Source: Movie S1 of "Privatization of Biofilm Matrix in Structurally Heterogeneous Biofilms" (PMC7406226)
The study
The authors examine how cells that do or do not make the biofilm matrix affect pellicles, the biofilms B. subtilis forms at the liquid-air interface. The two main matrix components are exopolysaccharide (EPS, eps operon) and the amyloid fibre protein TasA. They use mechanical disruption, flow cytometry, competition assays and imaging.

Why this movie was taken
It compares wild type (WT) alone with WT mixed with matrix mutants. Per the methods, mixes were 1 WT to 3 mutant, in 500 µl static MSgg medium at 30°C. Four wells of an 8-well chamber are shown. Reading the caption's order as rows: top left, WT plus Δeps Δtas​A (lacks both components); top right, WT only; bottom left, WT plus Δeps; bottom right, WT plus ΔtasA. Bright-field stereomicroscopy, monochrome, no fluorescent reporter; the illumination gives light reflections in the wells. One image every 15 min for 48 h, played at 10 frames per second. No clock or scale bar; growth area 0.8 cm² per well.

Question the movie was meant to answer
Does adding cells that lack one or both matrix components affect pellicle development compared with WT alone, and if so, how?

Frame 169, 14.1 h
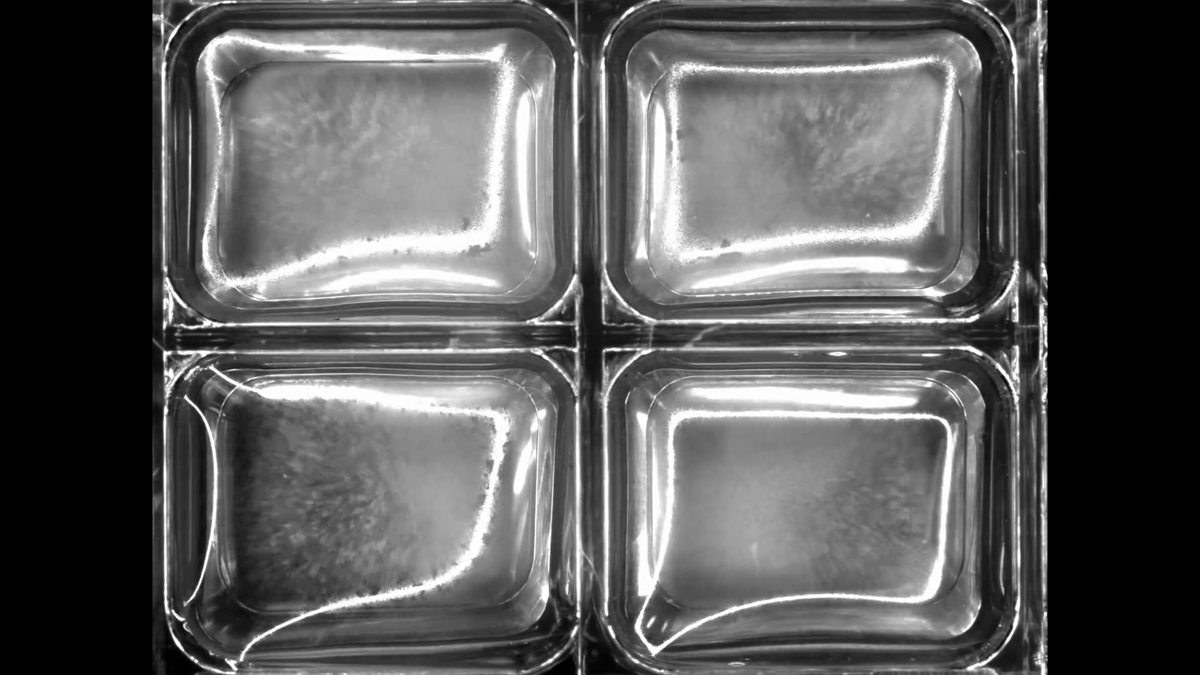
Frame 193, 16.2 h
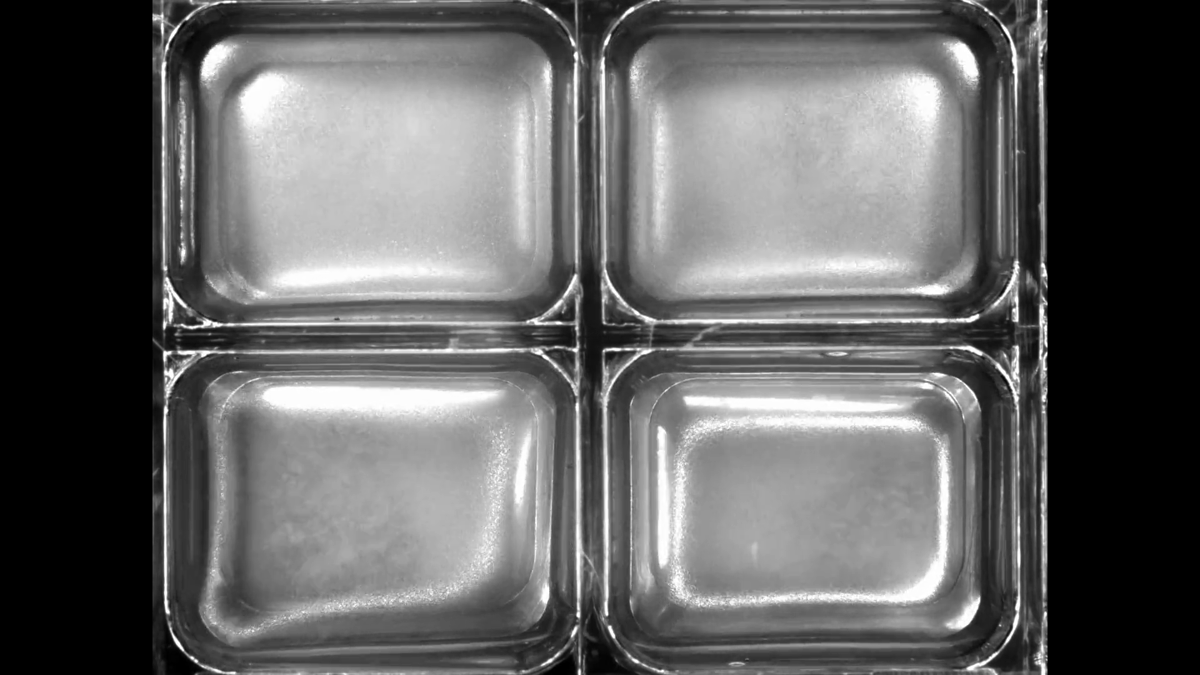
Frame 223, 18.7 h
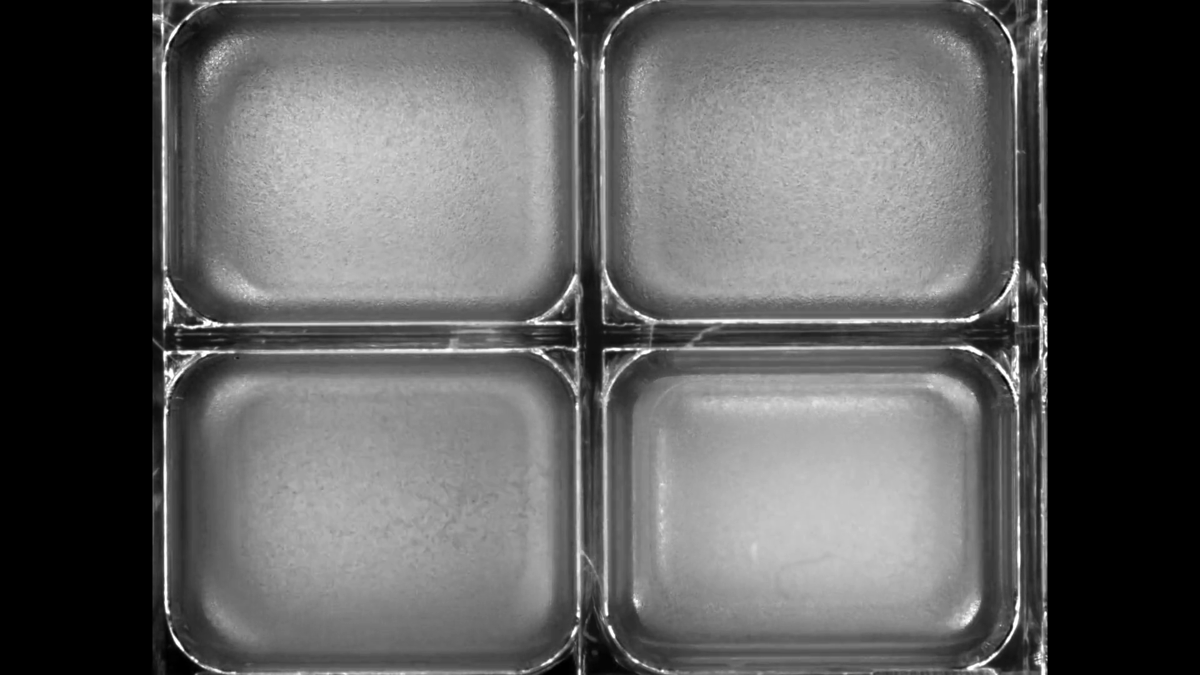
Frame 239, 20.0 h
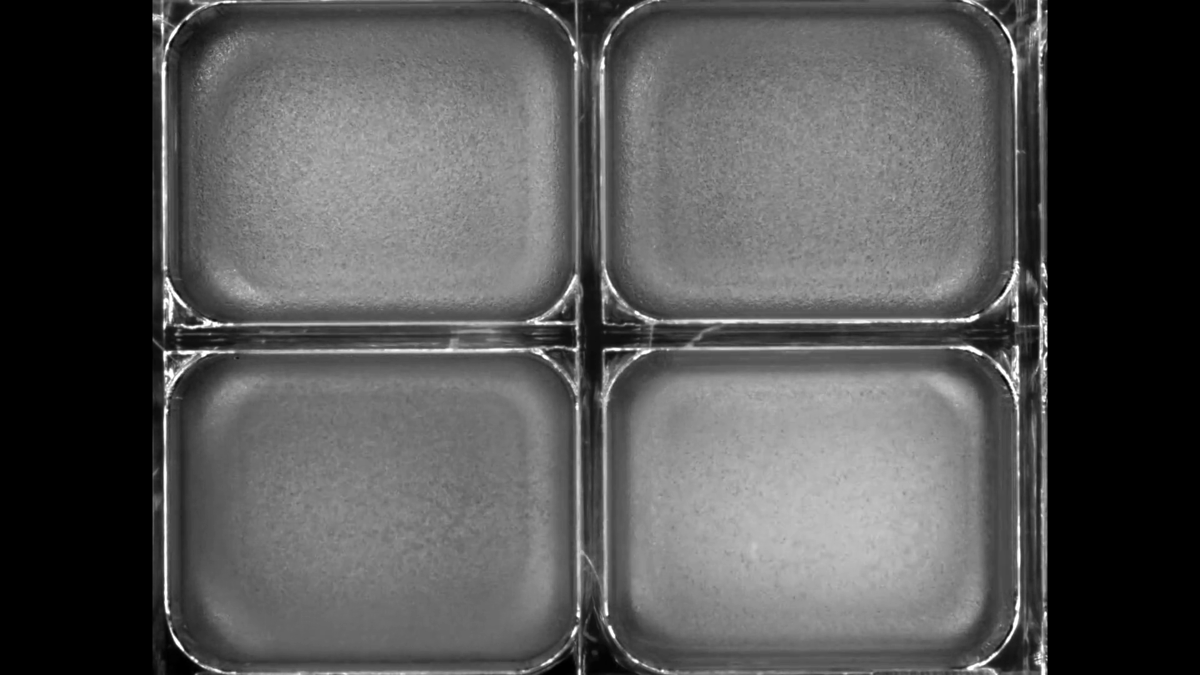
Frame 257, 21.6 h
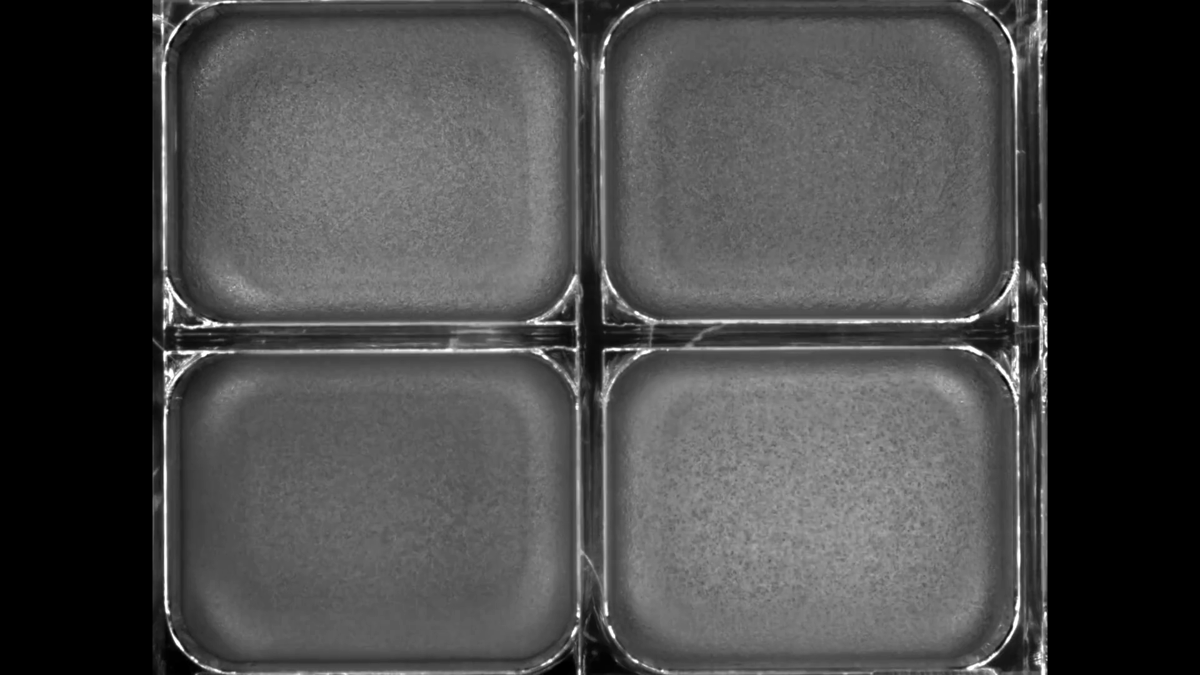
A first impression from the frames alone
The delay from surface coverage to folding sorts by the starting TasA-producer fraction, although absolute timing does not. Seen: WT and WT plus Δeps ΔtasA turn matte at about 15.2-15.5 h, WT plus Δeps at about 16.5-17 h and WT plus ΔtasA at about 19.6-20 h. Lasting folds begin at about 25.4-26.3 h in WT and 27.1 h in WT plus Δeps, but only slight creases exist by 28.8 h in the double-mutant mix, and ridges become recognisable only near 37 h in WT plus ΔtasA. The delay is therefore about 10-11 h in the two wells where every inoculated cell can make TasA, about 13 h in the double-mutant mix and about 17 h with ΔtasA. My notes said delay does not track missing components; counted from coverage, it does. Inference: EPS dilution may affect mainly how the surface is colonised and how folds look, while TasA dilution slows the stiffening or growth stress needed to fold. The 13 h versus 17 h gap shows TasA fraction is not the whole story; a surplus of EPS over TasA could add to it. One well per condition makes this a hypothesis.

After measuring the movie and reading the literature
Film-closing-to-folding delay does not track TasA producers
In one movie with one well per mix, films diluted with cells lacking EPS and films diluted with cells lacking both matrix parts waited about equally long to fold, some two hours longer than pure wild type, and the film diluted with TasA-less cells showed no detectable large folds, so the wait did not sort by the starting share of TasA makers.

Four wells, one per condition, were filmed once. Replicates, TasA titration and film mechanics, which the claim needs, could not be tested. The first reader proposed that the wait between closing of the pellicle and its first folds sorts by the starting share of TasA-making cells. I timed the two events separately.

Closing. Wild type, the Δeps mix and the double-mutant mix lose 90% of their glare within half an hour (16.5-17.0 h); the ΔtasA mix follows at 17.75 h, and other criteria put it 0.75-2.25 h behind wild type. The paper already shows this well starting late (Fig S4).

Folding. Wild type folds first, at about 25-25.5 h. The Δeps and double-mutant wells follow together at 27-28.5 h. Over 72 combinations of closing and folding criteria, Δeps never sits nearer wild type than the double-mutant mix, and the two mixes differ by a median of zero. These are re-scorings of three wells, not independent tests. Against me, the reader's own closing times make the double-mutant wait longer than Δeps in 12 of 12 combinations and pair Δeps with wild type in 3. They call two wells matte while glare is still plain.

The ΔtasA well shows a different structure. I see no large folds by 48 h; from about 37 h a fine net grows. As a control I added real wild-type folds to this well at 30 h: half-strength folds were detected, quarter-strength were missed, and at 46 h the detector hardly discriminated. Weak folds are therefore not excluded. Video compression also blurs late timing by an hour or more.

The explanatory variable is also doubtful. In the paper's 48 h mixes the double mutant is largely absent from the pellicle (Fig S3; Fig 4), so the film is nearly all TasA producers whatever was inoculated. ΔtasA cells do enter and lower robustness (Fig 5). The nearest paper opened, PMC9005697, finds pure ΔtasA pellicles weak and states that TasA is necessary for wrinkling. Poor folding in the ΔtasA mix is therefore expected; that softness causes it here is inference.

What remains is one well: the double-mutant mix, described as unimpaired, closes with wild type yet folds about two hours later. Quadrants agree within wells but are not replicates, so well-to-well variation or a smaller wild-type inoculum explains it equally well. I found no fold timing in the paper (Figs 1-5, S1-S4 viewed). The proposed sorting does not survive measurement.

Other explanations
A. Starting TasA-producer fraction sets a graded coverage-to-fold delay (first reader), about 7%. For: ΔtasA is extreme; the order double > Δeps appears with the reader's coverage times and in 31 of 72 measured pairs. Against: 34 of 72 reversed and 7 tied; Δeps never pairs with WT (0 of 72); two wells with the same 25% starting fraction differ in kind.
B. Dose of full (WT) producers delays folding in all mixes, about 30%, as part of the account. For: the Δeps and double shifts are alike. Against: ΔtasA had the same dose and differs greatly. Untested.
C. Well-to-well variation explains the 2 h differences among the three folding wells, about 40%, compatible with the account. For: n = 1, and menisci differed from frame 1. Against: quadrant onsets agree to 0.25-1.5 h, but quadrants are not replicates.
D. Codec or display artefact behind the main contrasts, about 5%. For: block updates, 41.25-41.5 h jump. Against: WT folds are large and lasting, and half-strength folds injected into ΔtasA are detected.
E. ΔtasA folds exist but are weak, or come after 48 h, about 25-30%. Not excluded: quarter-strength folds would be missed.

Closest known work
Nearest, opened in passages: PMC9005697. Interfacial rheology of pure B. subtilis PS-216 mutants; ΔtasA starts slightly later, is 'weak, thin, and decayed fast', and TasA is stated to be necessary for elastic pellicles and wrinkle formation; Δeps loses 55% of elasticity but starts earlier. Same: without TasA, late, weak, unwrinkled film. Differs: monocultures, no coverage-to-fold interval in mixes. Left as new: only the 2 h later folding of the Δeps and double mixes, one well each.
Source PMC7406226 (opened): slow ΔtasA mix and lower robustness are the same; no fold timing.
PMC8157956 (opened in passages): Vibrio cholerae pellicles, coverage then compressive stress then wrinkling at about 26 h; onset depends on inoculum density. Differs: organism, no TasA.
PMC12934947 (opened in passages): B. subtilis matrix-knockout co-culture colonies; wrinkling needs EPS and PGA. Differs: agar colonies, PGA rather than TasA.
PMC9499035 (opened in passages): Δeps in mixed pellicles; no fold timing in what I read.
PMC7171179, PMC10905994, PMC6499031: search listings only, not opened.

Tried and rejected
Projection on the 32-36 h pattern as a fold score in the ΔtasA well: tracks fixed speckle. Fine-scale contrast as fold onset: raised by a granular stage at 20-24 h and by late darkening. Low ridge thresholds: false positives before 25 h in the double and ΔtasA wells. Rescuing the WT-Δeps pairing by varying criteria: 0 of 72 measured pairs; 3 of 12 with the reader's coverage times. Ridge area as a late (46 h) fold detector: failed its injection control. Spectral centroid: weak separator.

